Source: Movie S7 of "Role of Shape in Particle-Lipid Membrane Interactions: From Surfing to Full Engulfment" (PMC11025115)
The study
The authors mix micrometre-sized SU-8 polymer rods with giant unilamellar vesicles (GUVs) made of DOPC lipid, a cell-free model of particle uptake. A non-adsorbing polymer, polyacrylamide (PAM), creates a tunable attraction between rod and membrane. They test how rod shape, rod orientation, adhesion strength and membrane tension affect wrapping of rods by the membrane.

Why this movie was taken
It tests membrane tension. A rod already fully wrapped by a GUV membrane at 0.5 wt % PAM is filmed during a hypotonic shock, used to raise the tension. The membrane carries a small fraction of rhodamine-labelled lipid (bright in fluorescence); the rod is not fluorescent and is seen in bright field. Imaging is by inverted microscope, normally as combined fluorescence and bright field, shown in grey. Two panels side by side carry the same clock and appear to show the same field at slightly different contrast; the paper text does not explain the difference. The printed clock runs from 0.0 to 5.0 s. Scale bars 10 µm.

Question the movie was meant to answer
Does the rod's position or orientation relative to the vesicle membrane change during the hypotonic shock, and if so, how and when?

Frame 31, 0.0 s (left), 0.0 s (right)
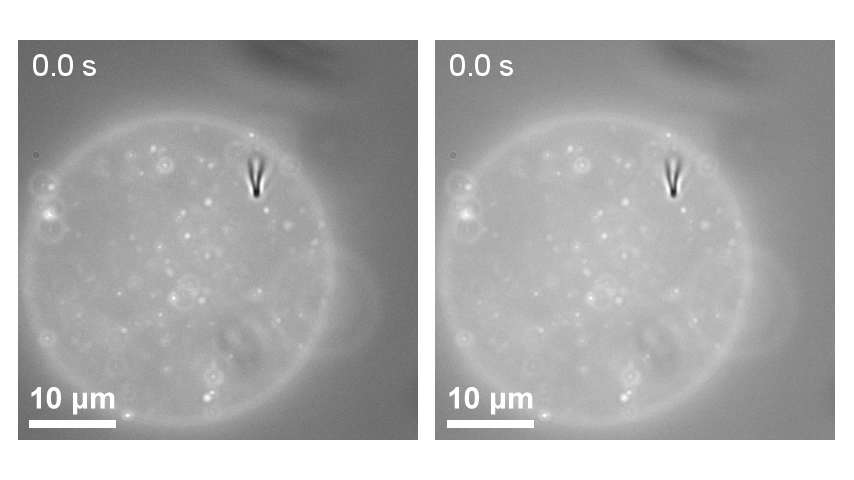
The system is a minimal, protein-free model of engulfment, in which a rod is held inside a membrane sleeve only by the balance of adhesion, bending and tension. PAM chains are excluded from the gap between SU-8 and the DOPC bilayer, and the resulting depletion attraction pays for each patch of membrane that covers the rod. Against this stand the cost of curving the bilayer, highest at the rod's ends, and the cost of drawing area from the vesicle, which grows with tension. The hypotonic shock should drive water into the GUV, use up its spare area and raise tension, testing whether the wrap holds, reorients or opens.

At the start, the GUV is nearly circular and about 35 µm across, so little excess area is evident, though its actual tension cannot be read from shape. The rod lies within the membrane outline, close to the rim, with its outer end toward the membrane. Its inner end is sharp while the outer end splits into diverging fringes, so it is probably tilted out of the focal plane. The wrap itself is not resolved; full wrapping is known from the authors, and a narrow neck to the GUV membrane is possible but unseen. Bright puncta are probably small labelled lipid structures. One frame cannot show whether swelling has begun.

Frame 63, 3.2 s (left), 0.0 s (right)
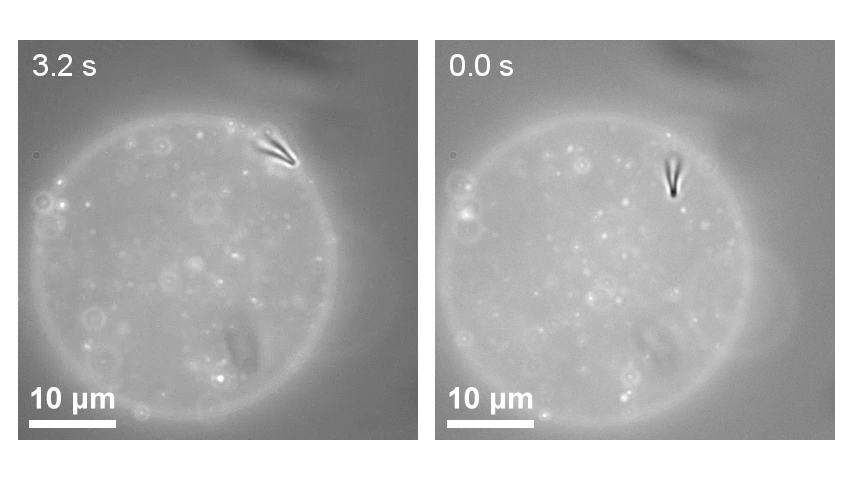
The GUV ruptures at about 1.5 s and throws the rod out through the opening. The rod stays inside through 1.4 s. At 1.5 s the membrane outline is interrupted over roughly 5 µm beside it, with wisps of labelled lipid outside the gap; by 1.6 s the rod lies outside, 7–8 µm from where it began, and the outline is continuous again. Over the same moment the GUV narrows from about 34.9 to 33.9 µm, some 8% of its volume, and then keeps that size. Water cannot cross an intact bilayer that fast, so lumen fluid probably streamed out and carried the rod. Hypotonic baths open pores several micrometres wide in other GUVs, usually for no more than 1 s (PMC4197780). Rising tension is therefore the likely cause, although neither tension nor the rod's sleeve is seen, and the pore may have opened at the sleeve or its neck.

The rod returns to the rim by about 2 s and rotates until, by 2.7–3.2 s, it lies roughly tangential along the membrane. Depletion attraction acts only over nanometres, so it could hold the rod once it touches but not pull it back; a membrane tether or flow is likelier. The other panel is still held at 0.0 s and adds no independent evidence.

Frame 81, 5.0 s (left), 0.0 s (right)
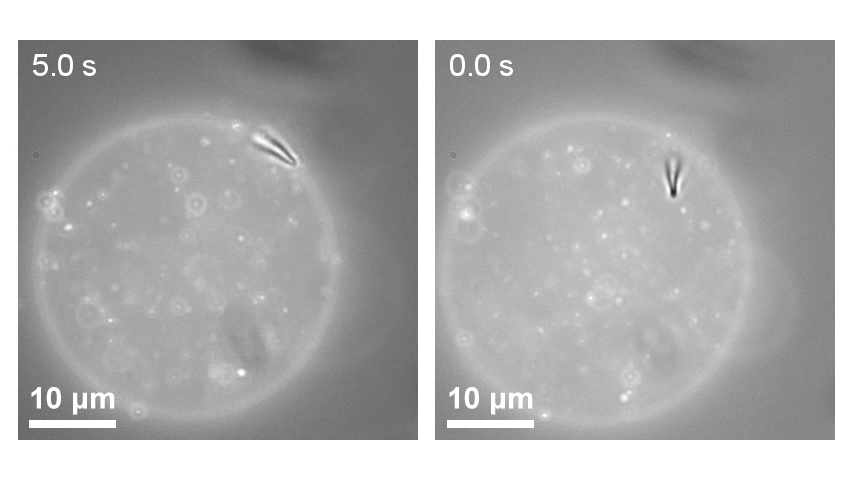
The rod rests side-on at the membrane of a GUV that has already vented, so this is contact after the burst rather than a balance struck under peak tension. From 3.2 to 5.0 s it stays at the rim, within about 10° of tangential, neither re-entering nor leaving. Its splayed fringes draw closer to parallel, mostly after about 4.4 s, so it is probably tipping flatter into the focal plane and bringing more of its length alongside the bilayer. Shallow wrapping is possible, but the membrane around the rod is not resolved, and slow diffusion in the PAM solution could also keep an unbound rod nearby for this long.

Depletion attraction should still reward contact, yet the rod is not taken in again. Too little spare membrane is a likely reason: the resealed GUV stays round, and its rim undulates less than that of the low-tension vesicles in the authors' engulfment movie. Those vesicles took several seconds to engulf a touching rod, so the time watched here may simply be too short. The GUV keeps its new size while labelled structures inside keep shifting, so it survives, with no measurable swelling.

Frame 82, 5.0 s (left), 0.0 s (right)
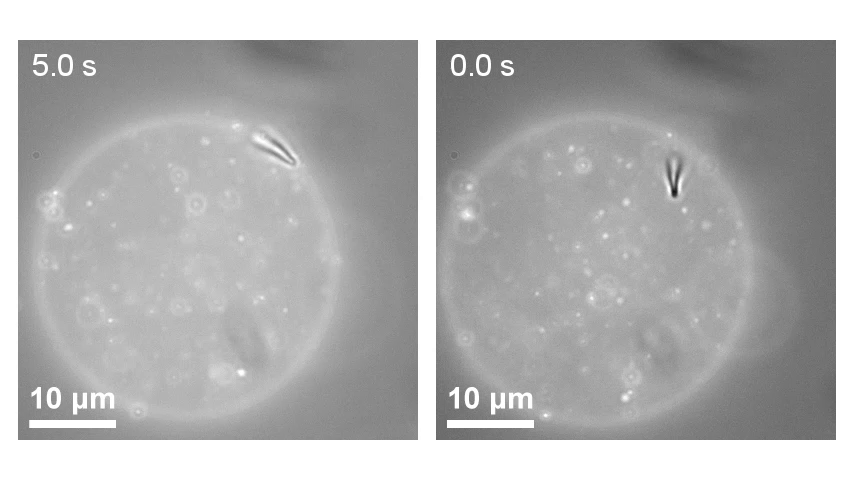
The system does not visibly change here: both clocks are held, the rod and membrane stay in place, and only the image contrast of the 0.0 s view differs. This adds no new evidence about how long the final state lasts.

Side by side, the two held states show the net response. The rod starts inside the outline, tilted roughly 40° from the local membrane normal, and ends at the rim, within about 5° of tangential. The GUV ends about 3% narrower than it began, so it has lost lumen volume rather than gained it, despite the hypotonic bath. That fits deep wrapping giving way to surface contact through a rupture as tension probably rose, but neither the sleeve nor the tension is seen directly.

A faint, out-of-focus outline bulges beside the GUV at 0.0 s and is hardly evident at 5.0 s. It could be spare membrane of the GUV or a neighbouring vesicle at another height; two still views cannot separate them.

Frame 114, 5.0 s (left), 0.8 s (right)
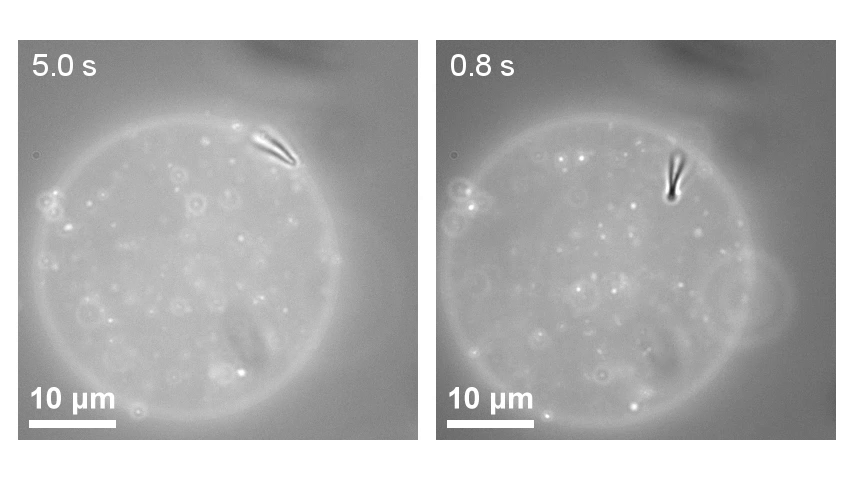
The rod stays engulfed during this first 0.8 s, so the vesicle still holds it despite any tension rise. This is the same event replayed more slowly, with twice as many time points, not a second trial. The rod's centre hardly moves, but from about 0.5 s it swings roughly 13° toward the local membrane normal and looks slightly longer, probably tipping toward the focal plane. A rod wrapped in a sleeve and tethered by a neck could pivot like this, but so could a Brownian rod. The turn is opposite to its final tangential pose, so release is not a gradual continuation of this motion.

The GUV keeps its diameter to within about 0.1 µm, so swelling remains unseen. Its rim moves only about 30 nm, near the measurement limit and less than in the low-tension vesicles filmed by the same authors, where it moves roughly 50–100 nm. The membrane is therefore probably already taut, with its slack used up, though its blurred rim could hide small undulations. Labelled lipid structures inside keep wandering through a fluid lumen.

The neighbouring outline sharpens into a nearly complete ring, about 10 µm across, overlapping the GUV rim. That favours a separate or attached vesicle at another height over slack membrane.

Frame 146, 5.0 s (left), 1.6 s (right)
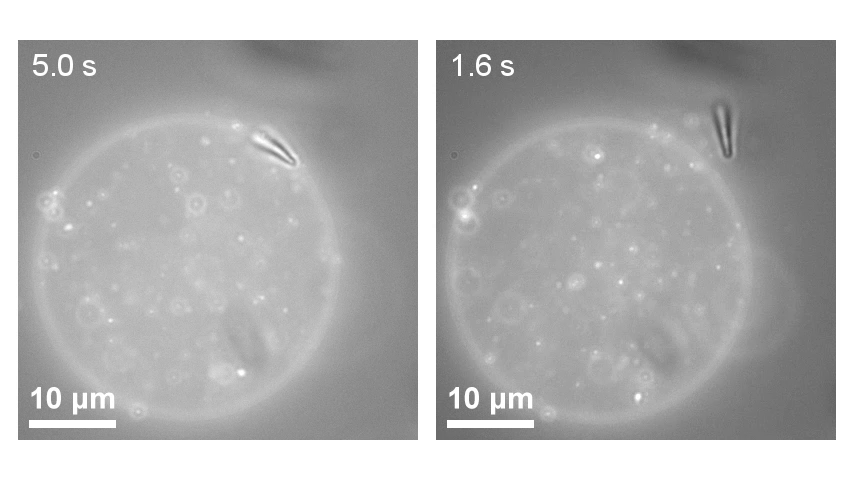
The GUV ruptures and expels the rod through a pore several micrometres wide. Until about 1.4 s the rod stays in place and only turns back roughly 10°, so its earlier swing was reversible wobble, not a lead-up to release. At 1.5 s it first appears at two positions about 3.5 µm apart, a blend of moments that catches the jump. Next it is outside, and the membrane is broken over roughly 5 µm at the exit site, with one lip bent inward and wisps of labelled lipid outside. By 1.6 s the outline is continuous again, and the rod has moved 7–8 µm in all, nearly along the membrane normal.

Labelled structures in the lumen shift about 0.8 µm toward the gap between 1.4 and 1.5 s, after wandering in no common direction. Within about 0.15 s the GUV narrows from 34.9 to 33.9 µm on all sides, with its rim equally sharp, so a focus shift is unlikely. That is about 8% of its volume and 6% of its area, close to the roughly 5% stretch bilayers tolerate (PMC4197780). Outflow therefore probably carried the rod and relieved the tension. A flattening sleeve would add membrane and could not drain the lumen, though the pore may have opened at the sleeve or neck.

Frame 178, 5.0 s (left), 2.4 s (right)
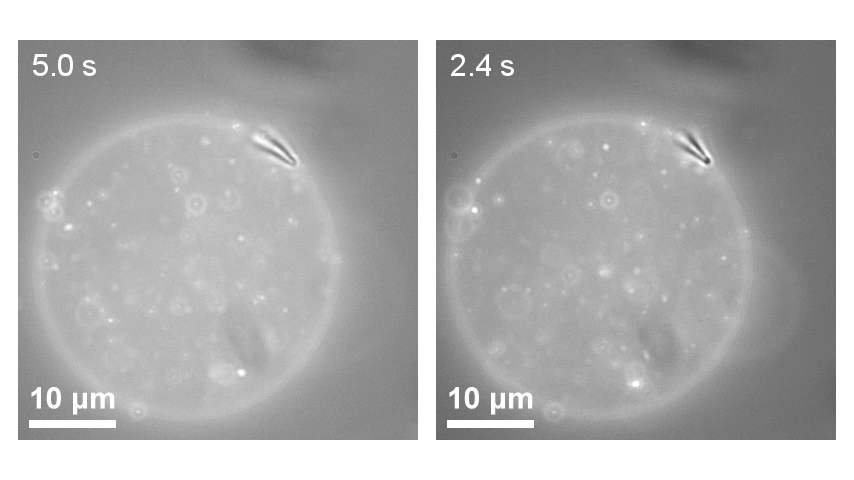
The expelled rod is drawn back to the GUV and then laid down along its resealed membrane, in two steps. From 1.6 to about 1.9–2.0 s, its near end closes the remaining gap of roughly 2.5–3 µm and meets the rim. From then until 2.4 s that end stays put while the far end swings steadily through some 30°, bringing the rod tangential.

The return outruns Brownian drift and is led by one end, while the GUV and its contents shift only about half a micrometre, so bulk drift does not explain it. Labelled lipid lies between the rod and the former gap from 1.6 s and looks brighter as the rod closes in, although the rod's own optical halo contributes. A strand of spilled membrane or remnant sleeve could therefore be reeling the rod in, but no strand is resolved, and elastic recoil of the polymer solution is another possibility. The pivot probably reflects depletion attraction zippering the rod down from its contact point. Its fringes remain splayed, so it is still tilted in depth.

The GUV stays round, with no swelling or second shrinkage, so the outflow has stopped.

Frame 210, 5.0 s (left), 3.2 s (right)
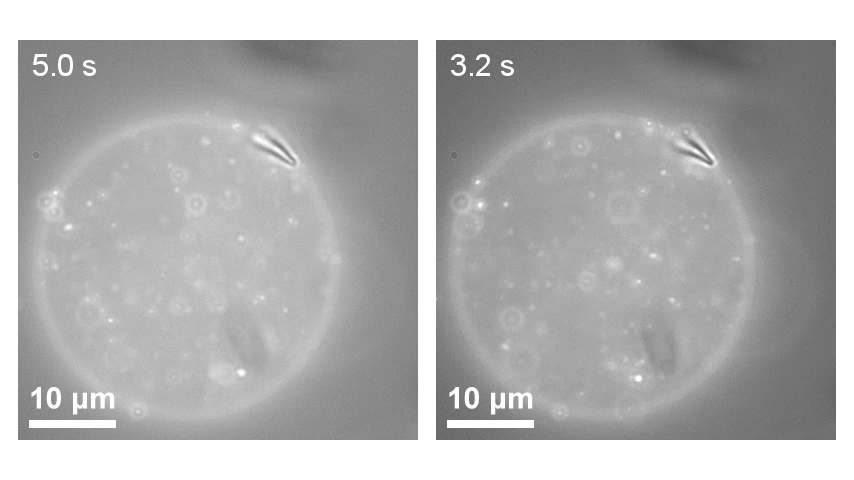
The rod has settled against the membrane, so the fast phase of the response is over. Its contact end stays at the rim and its axis turns only about another 10°, carrying it just past tangential until it rests roughly 9° off, with the splayed end slightly inside the outline. A turn this small is no bigger than the wobble before release, so it needs no continued pulling. Depletion attraction probably now holds the rod in place, and the rod shifts slightly with the GUV, as an attached rod would. Its fringes still splay, so it remains tilted in depth and may touch mostly near one end.

The GUV keeps its reduced size and round outline while labelled structures still wander inside, so the pore stays closed and the vesicle neither swells nor bursts again. The neighbouring outline fades without changing the GUV, favouring a separate vesicle leaving focus. A blurred, elongated dark body overlapping the GUV sharpens, probably a second rod at another height; it makes no comparable jump.

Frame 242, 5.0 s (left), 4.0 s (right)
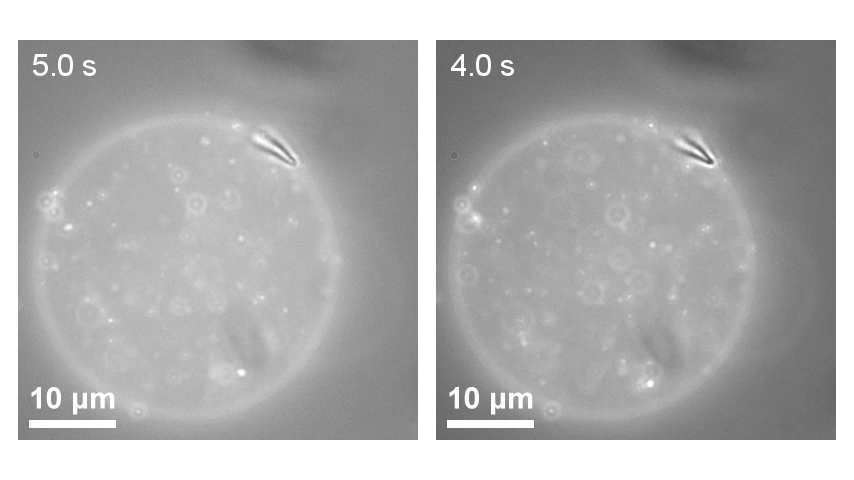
The rod is now pinned against the GUV membrane, and the system looks mechanically settled. From 3.2 to 4.0 s the rod's contact end stays at the rim and its axis holds within a few degrees, a smaller change than its wobble before release. Depletion attraction probably holds it there, perhaps with a shallow membrane wrap. Its fringes stay splayed, so it has not yet tipped flat and adhesion has not visibly drawn more of its length onto the bilayer.

The other dark body, probably the second rod, turns by roughly 15–20° and blurs, while labelled lipid structures in the lumen keep wandering. Thermal motion is therefore still active nearby, which favours attachment of the first rod, although viscous PAM solution outside could also slow a free one.

The GUV keeps its round outline and size, giving no sign of renewed swelling, leakage or re-engulfment. Tension remains inferred.

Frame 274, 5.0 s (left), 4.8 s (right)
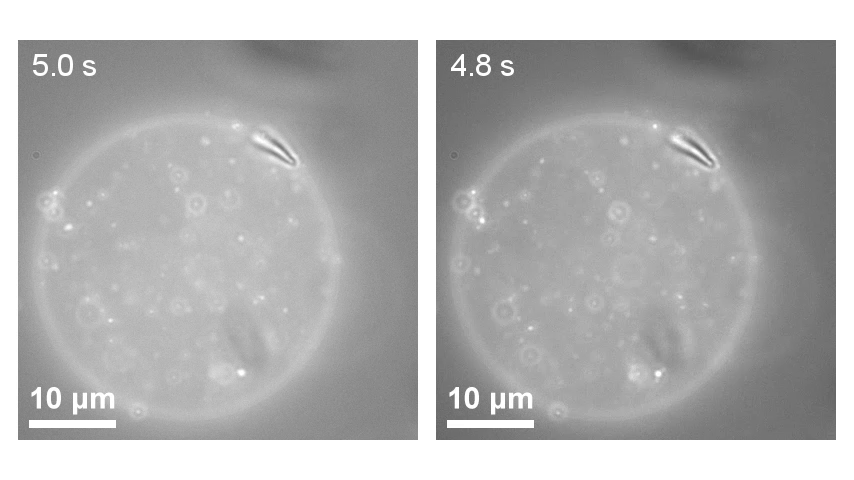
The rod's in-plane position is settled, but its tilt in depth probably relaxes now, which would lay more of its length along the membrane. Through 4.2 s its fringes open at about 19° from a sharp contact end. From 4.4 s they narrow, reaching about 12° by 4.8 s, and the rod looks nearly 1 µm longer, while the contact end stays at the rim and the in-plane axis turns only a few degrees closer to tangential. The fringes still converge, so some tilt probably remains. The GUV rim keeps its sharpness, so a focus shift is a less likely cause.

Depletion attraction rewards every added patch of contact, so it could pull the rod flat after the larger in-plane swing. Brownian rocking about a pinned end could do the same, and less than half a second is too short to exclude it.

The GUV stays round and constant in size, and its labelled lipid structures keep wandering. Nothing indicates re-engulfment or further release, though shallow wrapping would be unresolved.

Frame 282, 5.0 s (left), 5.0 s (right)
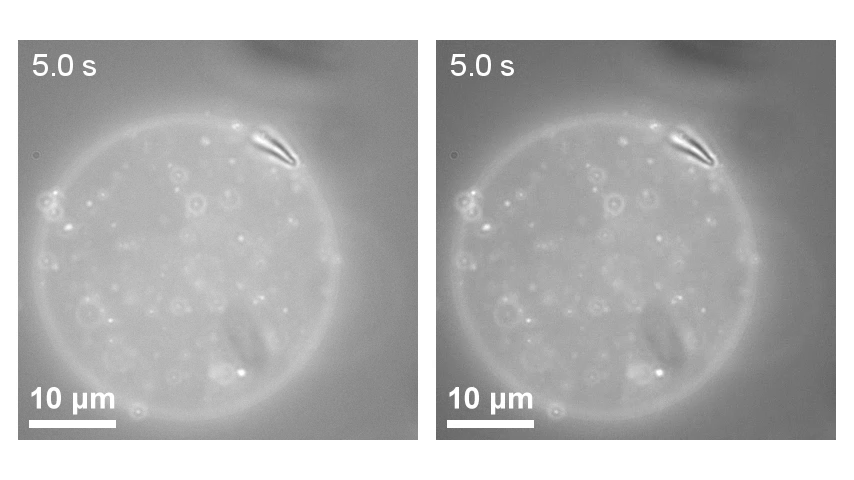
The rod holds its side-on state at the membrane to the end, with no sign of re-engulfment or further release. Its contact end stays at the rim and its axis stays within about 5° of tangential, while the probable second rod shifts and small labelled lipid structures keep wandering in the lumen. The first rod is therefore probably held by depletion adhesion, though 0.2 s adds little proof. Its fringes still converge at the contact end, so some tilt in depth remains.

The rod's axis lies on the GUV outline or just inside it, rather than clearly outside. Partial wrapping would fit, as would contact above or below the vesicle's equator; the blurred rim cannot separate them.

The answer is yes: the rod is expelled near 1.5 s as a pore opens in the GUV, returns by about 2 s and lies tangential by 2.4 s. The GUV reseals and survives about 3% narrower. The open rim, the volume loss and the outflow favour a pore over an opening neck alone. That the shock's rising tension caused it remains inferred, and the fate of the sleeve is unseen.

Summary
A rod stays wrapped when depletion attraction, created as PAM is excluded from the gap between SU-8 and bilayer, outweighs the cost of bending the membrane and drawing area against tension. A hypotonic shock should drive water into the GUV and raise that tension. From 0.0 to 1.4 s the rod stays within the GUV outline near the rim, wobbling reversibly by about 13°, while the GUV keeps its size and its rim is nearly still. At about 1.5 s the membrane opens over roughly 5 µm beside the rod. The rod is outside by the next time points, 7–8 µm from its start, and labelled structures in the lumen shift toward the gap. Within about 0.15 s the GUV narrows from 34.9 to 33.9 µm, and its outline is continuous again by 1.6 s. The rod's near end returns to the rim by about 1.9–2.0 s, and the rod swings tangential by 2.4 s. It then stays at the membrane, its tilt in depth probably easing after 4.4 s. The GUV survives, round and smaller. Release therefore probably follows a tension-opened pore that reseals, as seen in other GUVs in hypotonic baths (PMC4197780).

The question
Yes, both position and orientation change. The rod goes from inside the outline (0.0 s), tilted roughly 40° from the local membrane normal, to outside the GUV (1.6 s), then to a side-on position at the rim (2.4 s, held at 4.0 and 5.0 s). Expulsion is abrupt, near 1.5 s; reorientation comes mainly after the rod regains contact, at about 1.9–2.4 s. The movie's title card calls this unwrapping. The movie adds that the loss of the wrap coincides with rupture of the GUV, rather than a gradual peeling. The wrap, its loss, the tension and the arrival of the shock are not visible, no swelling is seen, and this is one rod without an unshocked control. Residual shallow wrapping cannot be excluded.

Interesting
The GUV loses about 8% of its volume and 6% of its area in one step. The area change is close to the roughly 5% stretch that bilayers tolerate (PMC4197780), as if the membrane recoiled from near its limit. The rod staying inside until then suggests that a closed neck or other barrier, not adhesion alone, can keep a rod wrapped at high tension. Confidence in the pore is high, in the barrier low. A lumen dye with fast confocal imaging, and pipette-controlled tension, would test them.

The rod returns end-first over a few micrometres within about 0.4 s, with labelled lipid lying between it and the former gap. Spilled membrane or remnant sleeve could reel it in, though recoil of the polymer solution might too. Confidence is low to moderate. Brighter membrane label, or pulling the rod with optical tweezers, would test it.

After the burst the rod touches the membrane for about 3 s without being taken in. Low-tension vesicles in a companion movie engulf touching rods, but need about 6–7 s, so lingering tautness or too short a watch would both explain it. The rim stays as still after resealing as before, which favours little slack, with low to moderate confidence. Longer filming with flicker analysis would decide.

